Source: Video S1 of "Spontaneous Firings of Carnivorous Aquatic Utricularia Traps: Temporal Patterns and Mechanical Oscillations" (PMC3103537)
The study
The authors cut composed leaves from aquarium-grown Utricularia, keep them in deionized water for days to weeks, and use time-lapse imaging and image analysis to follow the state and shape of individual traps. The traps are millimetre-sized, and each has an entrance closed by a door.

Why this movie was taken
It is the general view of the preparation, with ten traps of one branch of Utricularia inflata in the same field. The leaf is held by tweezers (black) in unstirred deionized water, chosen so that no animals or fluid motion touch the traps. There is no stain, fluorescent marker or drug; it is a single greyscale view under constant white LED backlight, so darker means less light transmitted. It has 360 frames covering 11 h 12 min (accelerated 1680 times), which works out at about 112 s per frame. No clock or scale bar is visible in the frames supplied; the field size is missing from the caption text.

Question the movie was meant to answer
What, if anything, do traps do over hours when left undisturbed, and do traps on the same branch behave alike?

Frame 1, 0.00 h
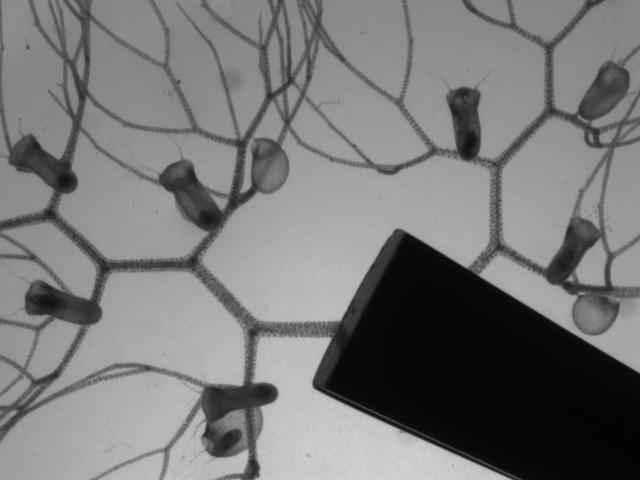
The system is one forked Utricularia inflata leaf carrying ten suction traps, each a hollow, water-filled bladder with thin, flexible walls and a door at the mouth flanked by hair-like antennae. From other work, glands in the wall are known to pump water out of the sealed lumen, probably driven by ion transport. Pressure inside falls below ambient, so the side walls bend inward and store elastic energy. When prey touches the door's trigger hairs, the door buckles open, the walls spring back and water rushes in within milliseconds; pumping then resets the trap over tens of minutes to hours. Here the still, animal-free water removes those triggers, so the experiment asks whether a loaded trap simply holds, or does something on its own, and whether neighbours act together.

Several traps seen edge-on already look loaded: their bodies are narrow behind a wider mouth, as expected if the walls are sucked in. Traps lying flat show a rounded, translucent face, which says little about their thickness and so about their pressure. The darker masses inside some traps may be old prey or debris, though edge-on walls also absorb more light. A single frame cannot show whether pumping is still under way or has reached a plateau.

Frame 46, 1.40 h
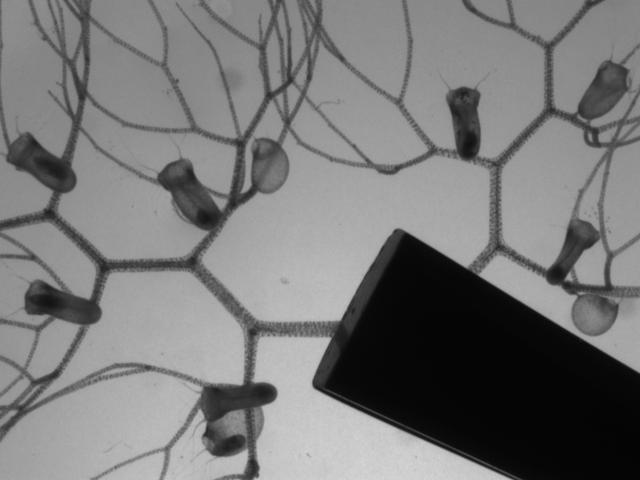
Two traps on this leaf fire while others load, so an undisturbed trap does not simply hold its set state. The edge-on trap near the tweezers on the right half narrows by about a sixth within the first half hour, then only slightly, as expected if wall glands pump against growing suction. The face-on trap beside it spreads its rim and the upper right trap deepens its lengthwise crease over the same period. These three probably fired shortly before recording began, perhaps during handling.

The upper of the two far-left traps fires twice. At 0.25 h its body widens by about a fifth within one frame, narrows again over the following hour, and widens abruptly again at 1.40 h. The door probably opened, and the walls sprang out as water entered, too fast for this frame rate. At 1.19 h the upper right trap loses its crease in one frame, probably a release too. A flexible object, perhaps a small animal, changes shape at its mouth, so contact cannot be excluded there. The other edge-on traps show no jump, so neighbours are not firing together.

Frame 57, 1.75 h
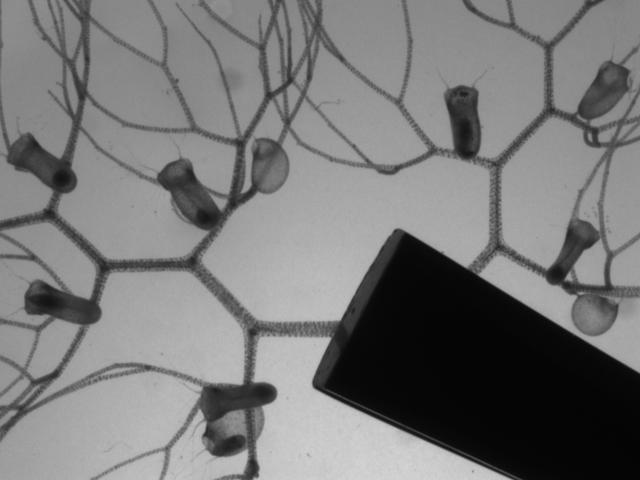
The trap that fired in the previous interval, the upper of the two on the left, is now reloading. Its broad body narrows progressively from 1.40 h, and by 1.75 h it has undone about half of its widening, while its dark contents have returned to the rear. This recovery supports firing rather than a torn wall or failed door: the door must have resealed, letting the wall glands pump water out and draw the walls inward again.

The mouth-up trap on the right half of the leaf now does the opposite. It holds its slender shape until 1.62 h, then becomes distinctly wider at 1.65 h and remains so. It has probably fired too, its walls springing outward as water entered. Its mouth and dark interior also look different, probably because the relaxed walls changed its shape; no prey is seen entering.

The upper right trap, released half an hour earlier, slowly regains its lengthwise crease, so it too is resetting. The remaining traps show no abrupt change. Each trap seems to run its own pressure cycle rather than obey a leaf-wide signal.

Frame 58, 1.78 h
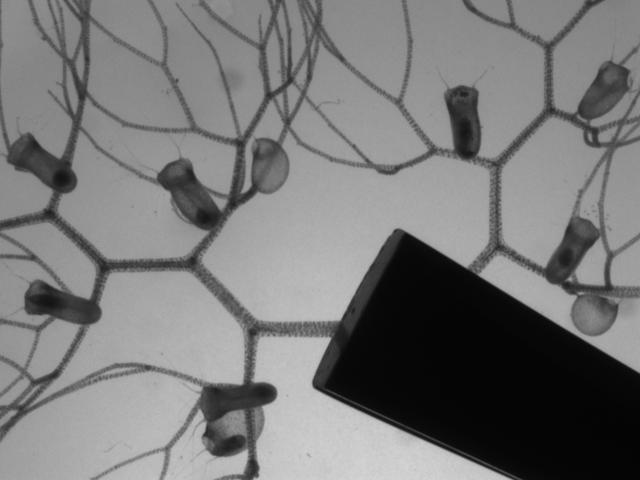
The edge-on trap beside the tweezers on the right half has now probably fired too, the fourth trap seen to do so. It kept a deep waist until 1.75 h, then one frame later, within about two minutes, its body is broad and nearly parallel-sided, some 40% wider. Wall glands only draw the walls inward, and slowly, so this sudden widening fits the door opening and stored wall energy pulling water in. No prey is visible at the mouth, so the trigger remains unknown.

Its dark contents also change, from a dense rear end to a separate oval in mid-body. Probably loose material, previously squeezed into the rear by the indented walls, was stirred by the inflow, though less wall overlap could also reveal it.

The mouth-up trap on the same half fired several minutes earlier and stays wide. That gap is too long for a direct mechanical jolt, and the other traps hold their shape, which again favours independent cycles.

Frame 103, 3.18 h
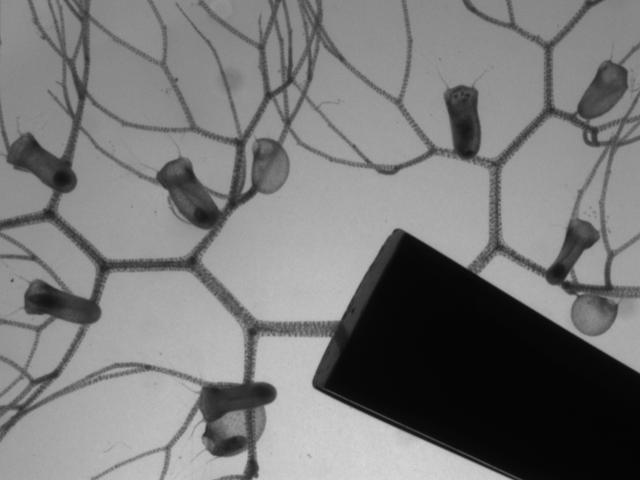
The traps that fired are resetting and several fire again, so undisturbed traps run a repeating cycle. The edge-on trap beside the tweezers on the right half narrows strongly by 2.25 h, deepens its waist a little by 2.50 h, then barely changes. Its glands probably emptied it quickly until suction, leakage and wall stiffness came near balance.

The upper left trap fires a third time at 2.65 h, about 1.25 h after its second, and the mouth-up trap a second time at 3.15 h, 1.5 h after its first. The upper right trap loses its lengthwise crease in one frame at 2.87 h, its second release. Face-on traps betray firing differently: the rim draws in within one frame, then spreads again slowly, probably because a trap whose side walls bulge outward becomes shorter in profile. The one beside the upper fork on the left half does this at 1.87 and again at 2.37 h, only half an hour apart, and the one beside the tweezers at 2.12 h.

The edge-on trap below the leaf fork shows no jump and slowly widens, so neighbours clearly differ.

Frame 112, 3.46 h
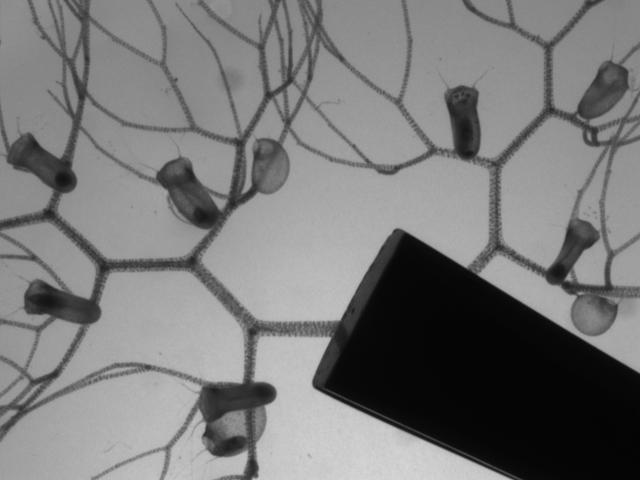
No trap fires in these 17 minutes, so the leaf is in a quiet stretch of slow pumping and holding. The mouth-up trap on the right half seems to be reloading after its probable second release. Its body draws in slightly behind the mouth, leaving the mouth end a little more flared, while its dark contents stay in place. The change is small but gradual and in one direction, as expected if wall glands are removing water from a resealed lumen; it is far from the one-frame widening of a firing.

The upper right trap is also resetting: its lengthwise crease, lost at its last release, is reappearing as the walls fold inward. The edge-on trap beside the tweezers on the right half keeps its narrow waist and dark rear end, and the upper left trap narrows only slightly. Both are probably in the slow phase, when strong suction and stiff walls leave little further visible narrowing. Stable width does not prove that pumping has stopped, since it may be offsetting leakage.

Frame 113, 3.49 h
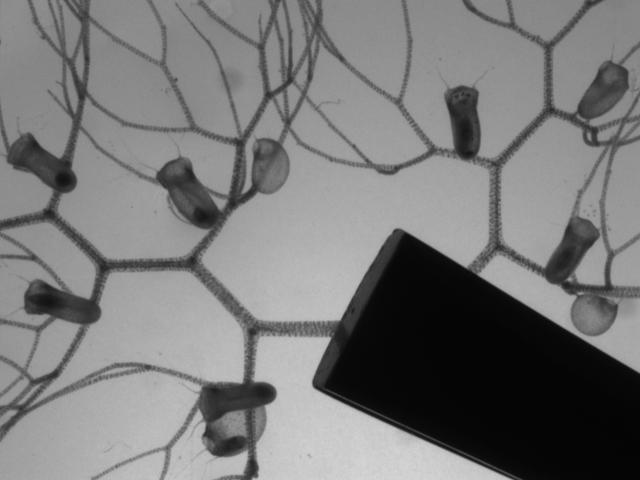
The edge-on trap beside the tweezers on the right half has probably fired a second time, about 1.7 h after its first release. Its deep waist at 3.46 h is gone one frame later: the body is broad, and the dark mass packed in the rear has become a diffuse oval in mid-body. The same rearrangement accompanied its first release, supporting loose contents freed as the walls spring apart and water enters.

This trap had held nearly constant width for about an hour, so visible narrowing stops well before firing. Its glands probably kept suction close to the door's buckling threshold, where slow pressure creep or a small disturbance could tip it. No prey is visible; tiny specks near the mouth were already there, so a chance touch cannot be excluded.

The mouth-up trap and the other neighbours keep their shapes, again favouring separate cycles. The intervals also seem to differ, with the upper left trap repeating after roughly 1.3 h.

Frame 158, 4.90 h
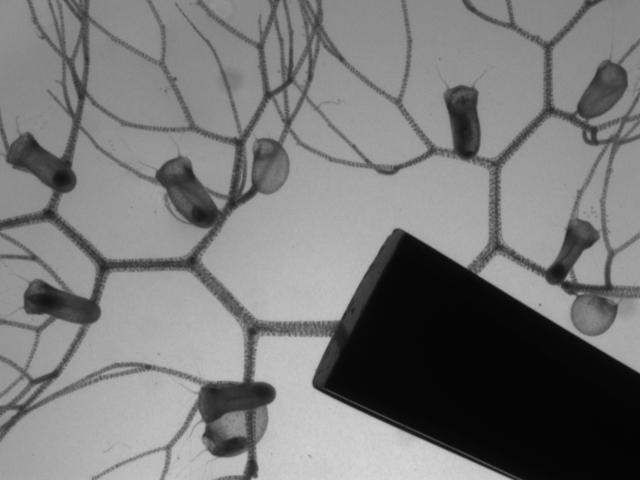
The traps are cycling through reset and release, each at its own pace. The edge-on trap beside the tweezers on the right half reloads after its second release. It narrows strongly by 3.96 h, forms a deep waist by 4.18 h, then hardly changes, while its dark mass returns to the rear. Repeating the earlier course shows that the door resealed and that wall pumping still works after two firings.

Five neighbours fire. The face-on trap beside the upper fork on the left half draws its rim in at 3.53 h, its third release, and the face-on trap beside the tweezers does so at 4.02 h, its second. The upper left trap broadens at 4.24 h, its fourth, 1.6 h after its third, so its interval is growing. The mouth-up trap fires a third time at 4.68 h; its two intervals, both about 1.5 h, suggest a refill-and-threshold rhythm rather than chance touches. The upper right trap loses its crease at 4.74 h, its third release.

The edge-on trap below the leaf fork still never jumps, though it keeps widening slowly.

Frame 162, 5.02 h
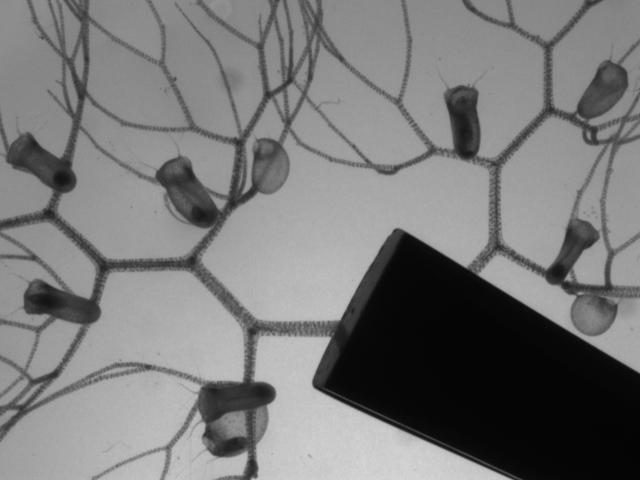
No trap visibly fires during these seven minutes, so the leaf is between releases. The edge-on trap beside the tweezers on the right half keeps its deep waist and packed rear contents. It has now held suction for about an hour and a half since its second release, close to the roughly 1.7 h that separated its first two. If a pressure threshold sets the rhythm, its door is probably nearing instability, but the wall shape gives no visible warning.

The mouth-up trap is still broad, with its contents spread along the body, as expected soon after its probable third release. Its glands are probably pumping, but any narrowing is too slight to distinguish here. The upper left trap stays slim and the trap below the leaf fork stays narrow. The steadiness of all these outlines shows that the earlier one-frame widenings were discrete events, not drift or flicker.

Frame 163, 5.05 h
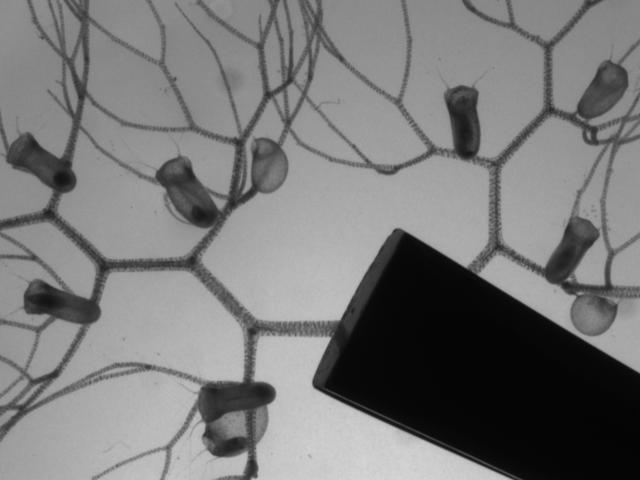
The edge-on trap beside the tweezers on the right half has probably fired a third time. Within one frame its waist vanishes, the body becomes broad and nearly parallel-sided, and the contents packed in the rear spread into a diffuse mid-body oval, as in both earlier releases. The door probably opened and the stored wall energy drew water in. Its two intervals, about 1.7 and 1.6 h, are similar, which favours glands pumping toward a repeatable door-buckling threshold over random touches. No prey is visible at the mouth, though a brief contact between frames could be missed.

The face-on trap on the left half, beside the upper fork, fires in the same two-minute frame. Its rim draws in by the same small step as in its earlier releases, 1.5 h after the last one. These traps sit on opposite halves, and the mouth-up trap and the other edge-on traps keep their shapes. With this many independent cycles, an occasional coincidence is expected by chance, so it is weak evidence for a shared signal.

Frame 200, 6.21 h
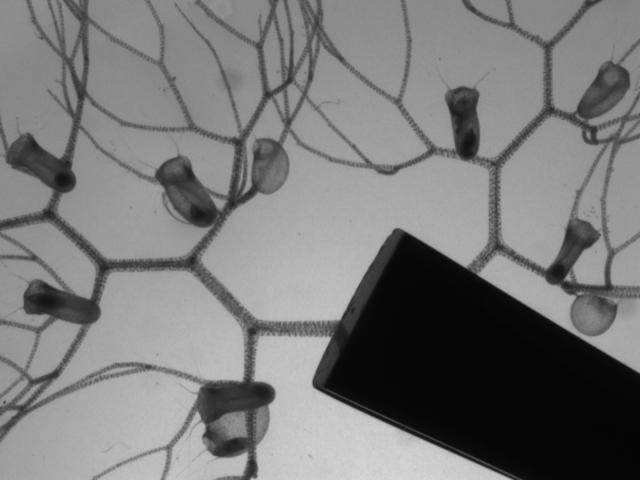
The edge-on trap beside the tweezers on the right half is reloading after its third release, so its door has resealed and the wall glands are again pumping water out. Its body narrows quickly until about 5.62 h, then deepens its waist only slightly as suction, leakage and wall stiffness probably approach balance. The dark contents move from mid-body back to the rear as the walls close in. The same course after three firings points to little short-term fatigue in wall or pump.

The mouth-up trap also reloads, more gradually: its body slims behind a flared mouth, and its spread contents gather into a dense rear mass. Its narrowing supports the probable third release reported at 4.68 h.

The upper right trap regains a lengthwise crease, probably its walls folding inward, which strengthens the case that losing this crease earlier marked a firing. No new release is evident in the other traps, though their views limit this reading.

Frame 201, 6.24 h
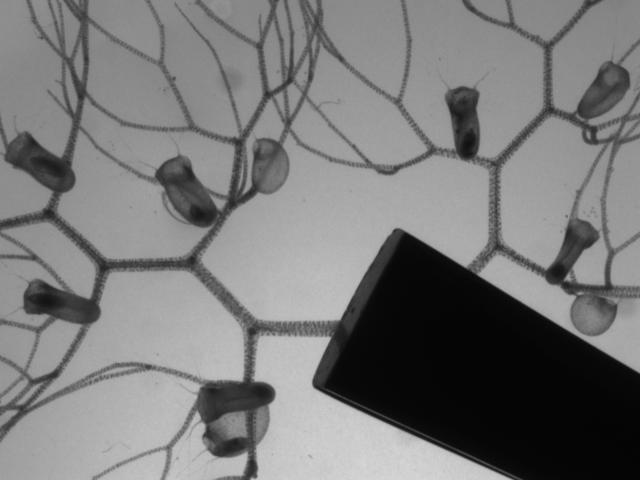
The upper left trap has probably fired again, its fifth release. Its slim, waisted body becomes broad within one frame, about two minutes, whereas its reloading takes tens of minutes. The door probably buckled open and let the stored wall energy pull water in. The dense mass packed in its rear becomes an elongated oval in mid-body, as in the edge-on trap beside the tweezers, so loose contents freed by the parting walls seem a common sign of firing. No prey is visible at the mouth, though a brief contact could be missed.

This release comes 2.0 h after the previous one, and its successive intervals are now about 1.15, 1.25, 1.6 and 2.0 h. The steady lengthening suggests a progressive change, such as weaker pumping, more leakage or a stiffer door, rather than cycle-to-cycle chance. The edge-on trap beside the tweezers, the mouth-up trap and the close neighbours on the left half keep their shapes, again favouring independent cycles.

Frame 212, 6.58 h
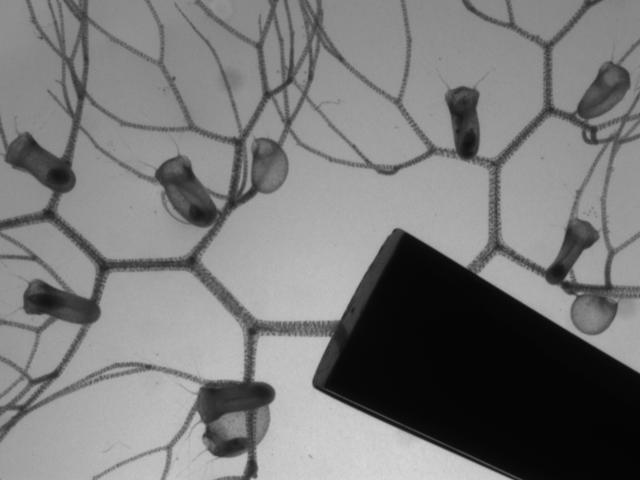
The upper left trap is reloading after its fifth release. Its wall glands are probably pumping water out of the resealed lumen, so the walls close in and the body behind the mouth gradually slims over about 20 minutes. The loose contents respond too: the mid-body oval moves rearward, and by 6.58 h it is a compact, rounded mass at the rear, probably squeezed out of the narrowing mid-body. This slow reversal supports the reading of the abrupt widening as a firing.

Both clearly cycling face-on traps fire meanwhile. The one beside the upper fork on the left half draws its rim in within one frame at 6.43 h, 1.4 h after its last release, and the one beside the tweezers on the right half does so at 6.49 h, about 2.5 h after its own. The separate intervals suggest that their closeness in time is chance.

The edge-on trap beside the tweezers keeps its deep waist about 1.5 h after its third release; if its earlier intervals reflect a pressure threshold, it should fire soon. The mouth-up trap stays slim.

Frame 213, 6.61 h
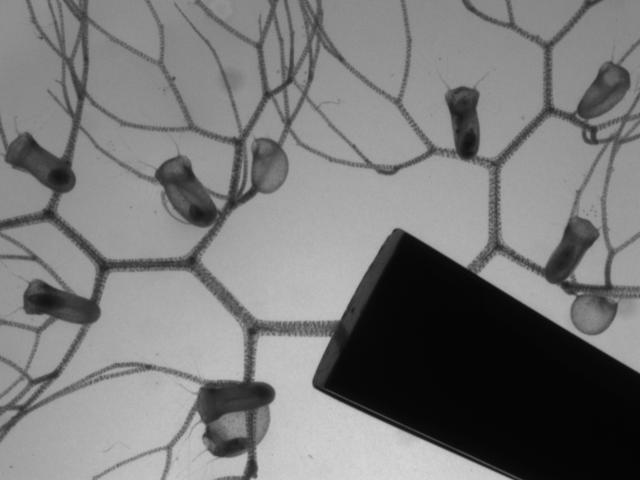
The edge-on trap beside the tweezers on the right half has probably fired a fourth time, when its earlier rhythm predicted. Within one frame its deep waist gives way to a broad, nearly parallel-sided body, and the dense rear contents spread into a diffuse mid-body oval, as in its earlier releases. The door probably buckled open and the walls sprang apart as water entered.

Its intervals are now about 1.7, 1.6 and 1.6 h. Chance contacts would be unlikely to keep such regular time, so the glands probably restore suction to a repeatable point at which the door becomes unstable. No prey is visible, and the specks near the mouth stay in place, though a brief touch between frames could be missed.

The mouth-up trap, only a short way along the same half, keeps its slim body and packed contents, and the upper left trap stays slim. The timer therefore appears to lie within each trap.

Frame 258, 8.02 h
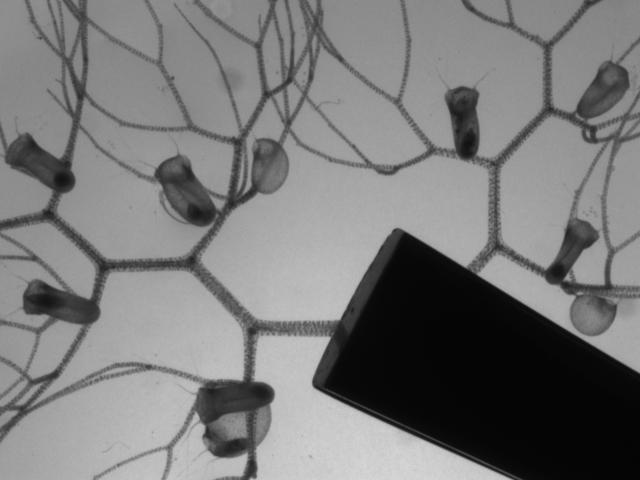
The edge-on trap beside the tweezers on the right half has reset after its fourth release, so its door still reseals and its wall glands still pump. Its body narrows most by about 7.08 h, gains a little more waist by 7.30 h, then barely changes, while its loose contents gather at the rear. This is the familiar course of fast emptying followed by a near-balance of suction, leakage and wall stiffness. By 8.02 h it has gone about 1.4 h since firing, slightly short of its usual interval.

The upper right trap fires at 6.80 h: its lengthwise crease disappears in one frame, then returns gradually and is deep again by 8.02 h. This is its fourth release, about 2.1 h after the third. The two cycling face-on traps spread their rims again, so both have resealed after their latest releases.

The mouth-up trap keeps a constant slim shape throughout, now more than 3 h after its third release. The upper left trap ends slim with a packed rear, and the edge-on trap below the leaf fork continues to widen slowly without a jump.

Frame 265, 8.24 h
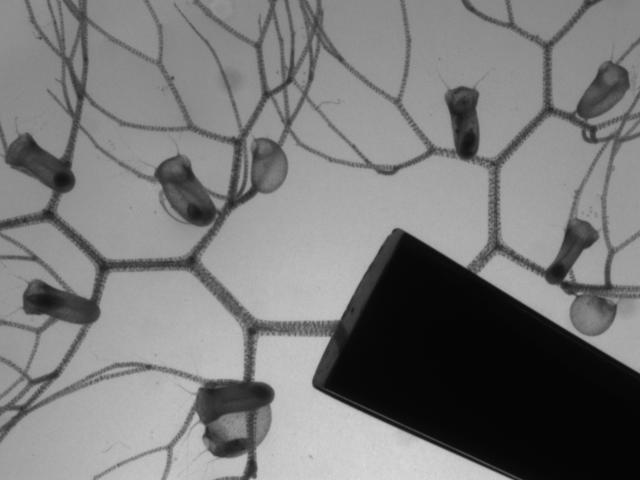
One trap fires in these 13 minutes while the others hold. The face-on trap beside the upper fork on the left half draws its rim in within one frame at 8.14 h, about 1.7 h after its previous release, and the dark fold across its face fades. Its walls have probably sprung outward as water entered.

The edge-on trap beside the tweezers on the right half keeps its deep waist and packed rear contents. It is now about 1.6 h past its fourth release, matching its recent intervals. Its suction is probably close to the door's buckling point, yet further pumping hardly narrows the stiff walls, so their shape does not reveal how near that point is. The upper left and mouth-up traps also stay slim.

A small dark body drifts through the water between the two far-left traps from 8.08 to about 8.2 h. It may be a particle or a tiny animal. Neither of those traps fires, and the body is well away from the trap that does, but the water is not wholly free of moving objects, so rare chance contacts remain possible.

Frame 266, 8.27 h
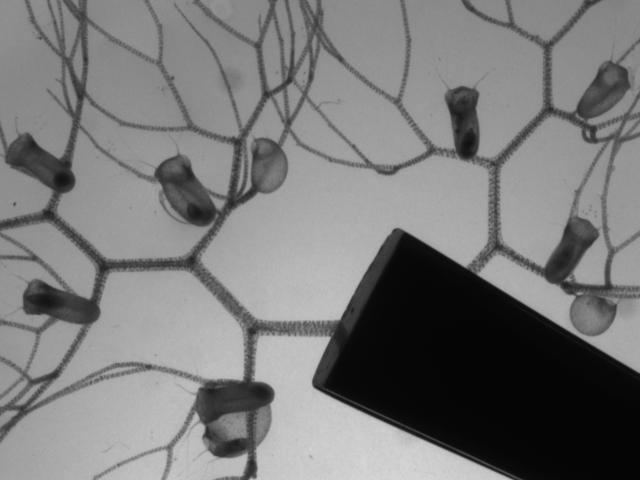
The edge-on trap beside the tweezers on the right half has probably fired a fifth time, close to when its rhythm predicted. Within one frame its deep waist gives way to a broad, nearly parallel-sided body, and the dense rear contents spread into a faint mid-body oval, as in each earlier release. The door probably buckled and the stored wall energy drew water in.

Its four intervals are now about 1.7, 1.6, 1.6 and 1.7 h, with no progressive lengthening. The glands therefore probably restore suction at a steady rate, and the door keeps a stable buckling threshold, with no sign of fatigue over five firings. No prey is visible, and the dark body seen earlier passed far away, on the left half, so it is an unlikely trigger.

The mouth-up trap stays slim with packed contents, the upper right trap keeps its crease, and the upper left trap holds its set shape, again consistent with a separate timer in each trap.

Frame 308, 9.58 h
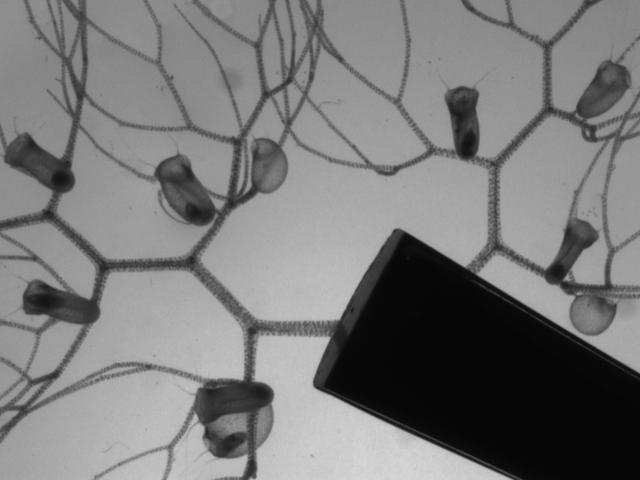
Four traps fire while the edge-on trap beside the tweezers on the right half reloads again. The upper left trap broadens at 8.64 h, its sixth release, 2.4 h after its fifth; by 9.14 h its walls have partly closed in and its contents are back at the rear. Its interval has doubled since the start, so perhaps its pump is slowing, leakage is rising, or its door is stiffening.

Below the leaf fork, the face-on trap behind its edge-on neighbour fires at 8.61 h. Its mouth and rim draw in and its dark contents are flung about in one frame, then the rim spreads slowly. It had shown no such rim movement for over 8 h, so it behaves quite unlike the regular traps. The upper right trap fires at 8.89 h and the face-on trap beside the tweezers at 9.11 h, about 2.1 and 2.6 h after their last releases.

The face-on trap beside the upper fork, released at 8.14 h, regains only a little rim width within minutes and then stops, so it has probably failed to reset. The edge-on trap beside the tweezers narrows strongly by about 8.92 h and remains loaded at 9.58 h. The mouth-up trap stays slim.

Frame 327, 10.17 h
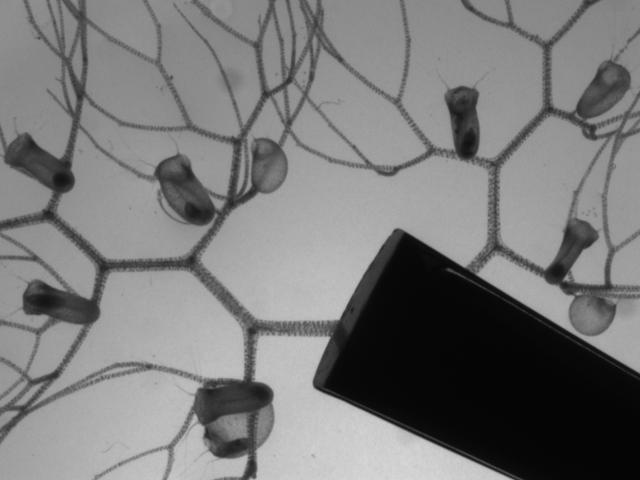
The edge-on trap beside the tweezers on the right half is holding suction past its usual firing time. It last fired at 8.27 h, so by 10.17 h it has gone about 1.9 h, against 1.6 to 1.7 h in every earlier cycle, yet it keeps its deep waist and packed rear contents throughout. A missed release is unlikely, because reloading takes tens of minutes and would have been seen. The earlier suggestion of a steady rate and a stable threshold therefore needs softening: pumping has probably slowed, leakage has risen, or chance helps decide when a nearly unstable door buckles.

Below the leaf fork, the face-on trap's dark contents jump toward the mouth at 10.08 h, but its rim does not draw in, so this is probably loose material shifting without a firing. The face-on trap beside the upper fork on the left half stays in its released shape, about 2 h after its last firing, so its door may be leaking or its pump failing. The upper left trap stays slim, while the mouth-up trap widens very slightly without a jump, either slow leakage or turning.

